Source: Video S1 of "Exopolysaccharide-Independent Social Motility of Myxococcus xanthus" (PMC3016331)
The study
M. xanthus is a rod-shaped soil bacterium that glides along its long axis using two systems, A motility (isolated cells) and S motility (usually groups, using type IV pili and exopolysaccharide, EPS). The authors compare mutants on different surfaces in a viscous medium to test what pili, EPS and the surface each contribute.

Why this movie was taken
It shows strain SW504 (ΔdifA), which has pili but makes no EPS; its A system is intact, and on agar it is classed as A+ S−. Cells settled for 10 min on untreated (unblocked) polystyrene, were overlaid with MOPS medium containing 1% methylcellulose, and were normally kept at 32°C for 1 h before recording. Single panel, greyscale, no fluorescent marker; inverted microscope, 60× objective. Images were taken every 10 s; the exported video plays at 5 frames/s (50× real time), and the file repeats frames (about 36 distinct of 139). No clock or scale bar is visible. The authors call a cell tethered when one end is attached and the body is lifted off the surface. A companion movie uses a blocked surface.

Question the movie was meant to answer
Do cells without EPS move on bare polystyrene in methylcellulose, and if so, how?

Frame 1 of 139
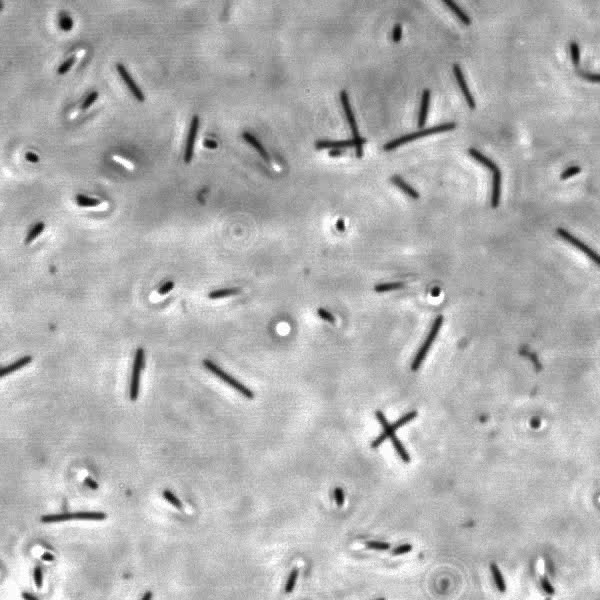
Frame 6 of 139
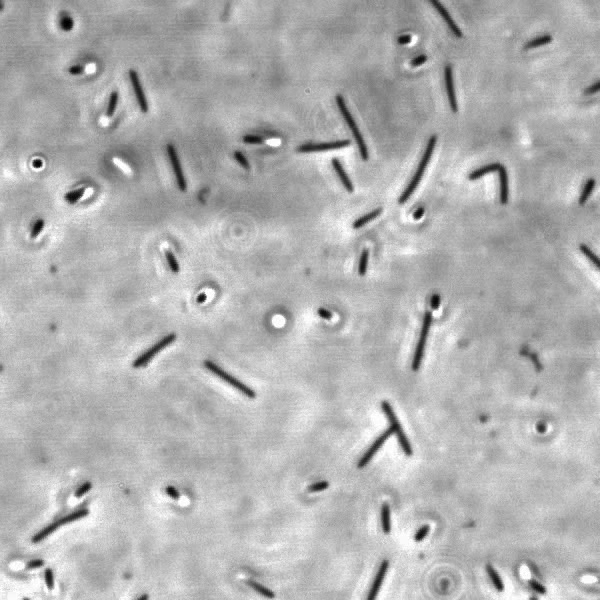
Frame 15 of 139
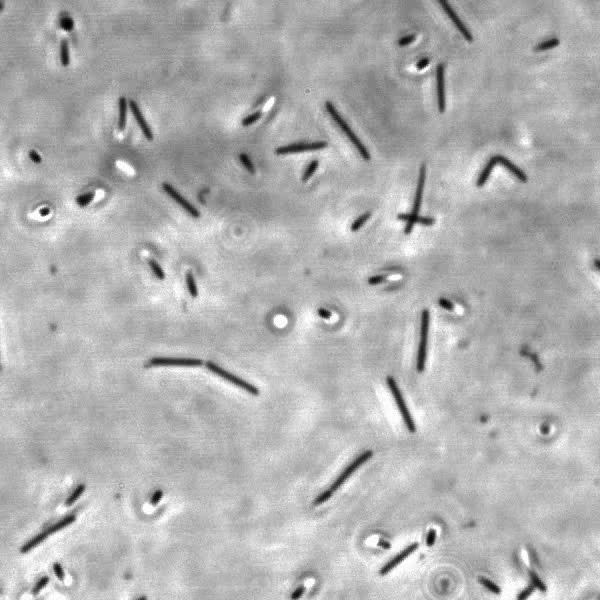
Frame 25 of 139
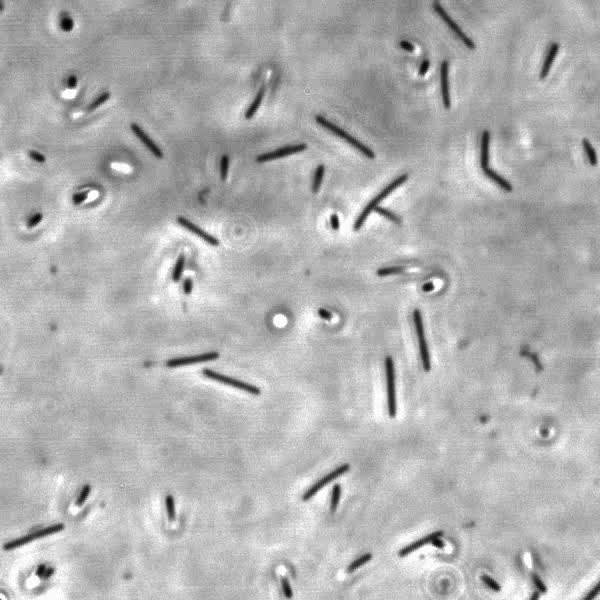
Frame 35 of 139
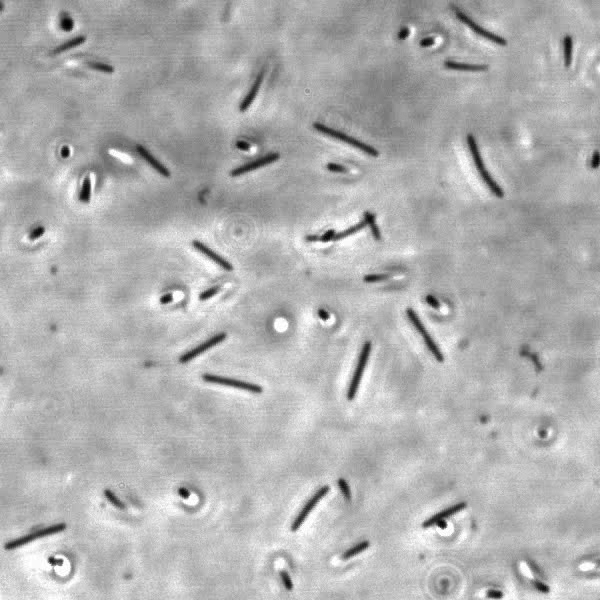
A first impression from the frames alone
The mid-body hinge folds repeatedly, always toward the same side. Frames: this cell is bent at the start, opens to a shallow curve (35-50), refolds (62-68), becomes an arc and nearly straight (73-92), refolds (97-116), snaps open (121) and rebends (130-135). Its apex turns progressively as the whole cell turns: up (6-15), left (25-68), lower left (104-116), down (130-135). At no sampled time does it clearly bend through straight to the opposite side. Established: septating rods may be weak at mid-body. Inference: a simple symmetric hinge pulled at random should bend both ways. One-sided folding suggests asymmetric septation, wall damage, built-in curvature, or a lasting pull geometry, and implies little rolling about the long axis.

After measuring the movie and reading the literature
One long cell folds only one way
Over nearly five minutes one unusually long bacterium folded and reopened at its middle several times, in every image toward the same side of its own body even as it turned around, while another long cell in the same field flexed in both directions.

This rests on one cell, and the decisive tests of cause (division or wall marker, faster imaging, following the cell to division) cannot be run here. The one available test of a septum, narrowing at mid-body, was negative: 0.87 of shoulder width against 0.875 in 89 other long-cell detections.

The observation itself holds. The file contains 30 distinct images at 10 s spacing, and in 30 of 30 the cell bends to the same side of its own body, by 10 to 115 degrees (images). It folds sharply, opens to a shallow curve and folds again, in four or five episodes. Its long axis meanwhile swings by more than half a turn, and the bend turns with it. At two steps the axis turns over 60 degrees and the ends could be confused; end positions and a slightly shorter arm, in 17 of 18 well-bent images, argue against a swap. A brief crossing between images cannot be excluded.

Another long cell in the field flexes by up to about 20 degrees and crosses through straight several times. So a change of side occurs in this strain and is detectable. Against a special explanation, three other cells keep a shallow one-sided curve in 15 of 15, 6 of 6 and 5 of 5 images, so slight built-in curvature is ordinary here.

The interpretation is partly supported. A pull fixed in the dish is ruled out by the turning. A slight rest bend with a soft mid-body is the best reading. With four or five episodes, chance agreement is p about 0.06 to 0.13, and a symmetric hinge that never fully reopens could keep its side by memory. The cell is long (about 66 px against a median of 46) and folds near its middle, as a pre-divisional cell might, but it neither narrows more than others nor divides. That pili do the pulling is inferred.

None of the 5 other movies opened showed a second such cell. The blocked-surface movie of the same strain has long cells that barely flex (by eye); S5 has one steadily bent, immobile cell.

The source paper treats motility, tethering and velocity; nothing on bending was found in the text read or Figs 1 and 3. Figs 2 and 4-7 were not opened. The nearest opened paper describes one-sided hinges between daughters after rapid wall fracture, absent from the Proteobacteria surveyed. Left as new is a single, well-measured cell that refolds to one side.

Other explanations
1. Ordinary built-in curvature plus a soft mid-body. FOR: shallow one-signed curves in 3 other cells. AGAINST: none of those folds sharply. This is the plainest form of the best explanation, about 0.4.
2. Symmetric hinge, one side by chance or by memory of the last fold. FOR: 4-5 episodes only, autocorrelation 0.6, reopening never reaches zero. AGAINST: the comparison cell reverses side, but its bends are small and it is a single cell. About 0.3.
3. Asymmetric septum or wall damage. FOR: long cell, hinge near the middle. AGAINST: no extra narrowing, no separation within 290 s. About 0.2.
4. Pull geometry fixed in the dish. AGAINST: the bend side turns with the body. Under 0.05. A geometry that travels with the cell is not excluded.
5. Two cells end to end. FOR: such pairs join and part in this movie (row 1, frames 19-29). AGAINST: no gap in 30 images, folds up to 115 deg, combined length of one long cell. Under 0.07. Two daughters joined at a point are not excluded.
6. Reversal missed through an end swap at 19->24 or 120->125, or a crossing within 10 s. AGAINST: end distances and short-arm mark. Swap about 0.05-0.1; a brief unsampled crossing cannot be excluded.
7. Rolling or projection. AGAINST: both arms stay dark and in focus; a half-roll would reverse the side. FOR: the shorter arm measures 26-27 px in the last two images against 30-33 earlier, so slight tilt late on is possible. Under 0.05.

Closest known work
Nearest opened: PMC4999543 (passages). Rods such as C. glutamicum and M. smegmatis snap at division and leave daughters joined by a one-sided hinge in a V. Same: one-sided mid-body hinge. Differs: about 10 ms wall fracture, and not seen in the Proteobacteria examined. Left as new: repeated folding and reopening of one Myxococcus cell toward one body side, without evidence of division.
PMC4731782 (opened in passages): same strain, surface and medium; velocity, standing up and sideways motion. No mid-body folding in the passages read.
PMC10653833 (opened in passages): long and constricting M. xanthus cells and pilus secretin at nascent poles; no bending in passages read.
PMC3879274 (abstract opening only): mechanics of filamentous E. coli; not opened.

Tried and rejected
Automatic tracks of other bending cells in S1 and S5 were not used as a count of hinges: most large angles were halos of tilted cells or touching cells (montage). The skeleton angle for frame 24 (20 deg) was wrong because of a bright spot and was replaced by the model fit (63 deg). The S2 detector failed (16 detections), so its near-stillness is by eye only. Mid-body narrowing was measured and was not different from other long cells. In the comparison cell two images with lengths of 63-71 px may include a touching neighbour; its change of side is also visible in images without one (frames 53, 67-72, 110).

